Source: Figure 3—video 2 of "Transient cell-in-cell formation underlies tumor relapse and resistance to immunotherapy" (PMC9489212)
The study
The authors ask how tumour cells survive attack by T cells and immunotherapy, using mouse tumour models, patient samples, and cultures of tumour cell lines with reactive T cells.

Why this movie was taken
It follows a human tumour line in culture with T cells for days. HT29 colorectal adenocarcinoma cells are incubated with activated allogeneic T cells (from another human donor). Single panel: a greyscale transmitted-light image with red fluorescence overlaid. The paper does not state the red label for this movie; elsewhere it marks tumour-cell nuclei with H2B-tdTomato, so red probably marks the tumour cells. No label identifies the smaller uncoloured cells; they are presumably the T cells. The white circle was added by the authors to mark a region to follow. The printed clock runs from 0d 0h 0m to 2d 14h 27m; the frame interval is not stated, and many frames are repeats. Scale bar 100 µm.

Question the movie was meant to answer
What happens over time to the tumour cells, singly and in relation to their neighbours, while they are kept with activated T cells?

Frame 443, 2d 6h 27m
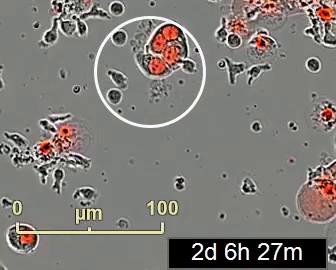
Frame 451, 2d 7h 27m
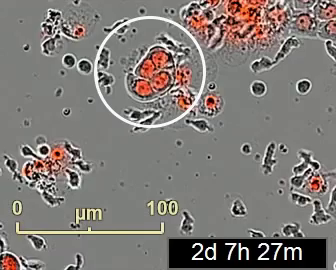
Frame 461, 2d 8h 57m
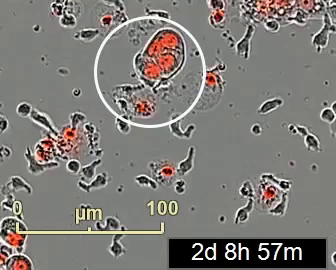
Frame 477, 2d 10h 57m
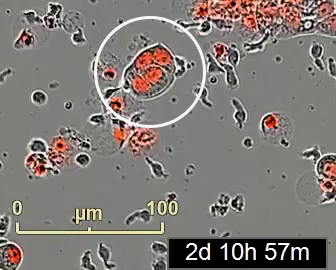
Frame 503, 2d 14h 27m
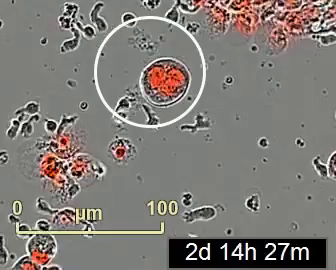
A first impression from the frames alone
Survivors end as one smooth round body in which four nuclei and all inner borders can no longer be told apart. Seen: four separate nuclei with bright borders at 2d 10h57m become overlapping label masses inside a thick, continuous rim of about 34 µm at 2d 14h27m. A rimmed label sits over a wider one at 2d 13h27m, and no cell is seen leaving or fragmenting. T cells thin out on its surface as it rounds. Inference: this may be a multi-cell enclosure, strong compaction in depth, or fusion into a syncytium. It is the most complete loss of individual outlines in the movie, after more than two days with T cells.

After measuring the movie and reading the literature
Surviving tumour cells pack into one round body
One group of four tumour cells that outlived T cell attack pulls together into a smooth round body, which is most likely the cell-inside-cell packing the paper already reports, although whether the cells stay separate was not tested in this body.

The deciding tests cannot be run on this movie: there is no membrane label, depth series, second colour or later frame. What follows concerns one group of cells.

The four tumour cells left in the circle do pull together. At 2d 10h57m four nuclei are separated by bright borders; at 2d 14h27m one continuous rim surrounds overlapping red lobes. The area spanned by the nuclei falls from about 510 to 393 um2, unevenly. Total red is steady from frame 486 on, whereas it drops earlier when a swollen cell leaves. Fewer T cells and less debris touch the body, though the measure cannot tell them apart.

The stronger claim, that all inner borders are lost, does not hold. One rimmed cell lies over a wider body at 2d 13h27m and lobes with borders are visible at 2d 13h57m; only one of the last six distinct images, the final one, lacks a clear border.

The same cells packed once before. Four red bodies at frame 10 formed one smooth body within about an hour, with curved inner borders, and opened later. This favours separate cells, but the opening was incomplete. Two came out singly; the third body carried 1.5-2.0 times the label of its neighbours in 13 of 13 frames over about 22 hours and looks two-nucleate. It may be an enclosed pair or a fused one. So packing can reverse, but full reversal was not seen here.

Two of five other movies, both mouse melanoma, show similar bodies; one spreads out again with its nuclear colours distinct. The best reading is tight packing of separate cells, some over or inside others, at about 80%. Enclosure and stacking cannot be told apart. Fusion, about 13%, is not excluded: the authors' evidence against it comes from mouse melanoma, and one HT29 confocal pair shows separate dyes. Later death is open because the record stops. Nothing here tests whether T cells caused this particular rounding.

The paper reports the phenomenon. It cites this movie for tumour cells that constantly form and leave cell-in-cell structures and plots HT29 at about 40% with T cells against about 6% without. A later paper describes cell-in-cell in the same line under natural killer attack. The end frame is an example of the reported behaviour. The only loose end is the double-label body, one event, worth a two-colour check in HT29.

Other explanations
1) Stacking or compaction without enclosure: about 35%, counted inside the 80%. For: overlap in depth at 491-503. Against: continuous outer rim, and HT29 cell-in-cell in fixed images. Cannot be separated here.

2) Fusion of some or all four into a shared cytoplasm: about 13%. For: no clear border at 503; the earlier double-label body that stayed joined about 22 h. Against: borders 30 min before the end; no mixing in the paper's B16 test, which was not done on HT29. That double body may equally be persistent enclosure.

3) Pre-death rounding or swelling: about 5%. For: a cell of this group swelled and left at 407-422. Against: steady red and no balloon by 503. The movie stops, so later death is open.

4) Focus or overlay artefact alone: about 2%. The red overlay is coarse, and an upper cell out of the focal plane may hide borders at 503; but the background stays sharp and the group visibly rounds.

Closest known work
PMC9489212 (source paper, opened): same movie, same line, same claim of transient cell-in-cell under T cells; fusion rejected in B16; reversible, entosis-like. Left over: only that this four-nucleus end state is not singled out.
PMC11984389 (opened by passage): homotypic cell-in-cell in HT29 and HCT15, by time-lapse, with NK-92MI resistance. Differs: stem-like outer cells, survival benefit to the outer cell.
PMC3824662 (not opened, abstract): killer cells inside tumour cells, a different kind.
Nothing substantive is left as new.

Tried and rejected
My own earlier wording, that the first body simply reopened, was narrowed after measuring label per body: reopening was partial. Automatic outlines failed where T cells or debris touch (improved but contaminated at 471-482 and 503). Threshold counts of nuclei gave 2-3 where four are plain. Red-dip contrast did not separate early from late states, and the bright-line measure is ambiguous: it is as low at 500, where borders are seen by eye, as at 503. Searches for HT29 compaction or T-cell-driven tumour fusion found no closer case.

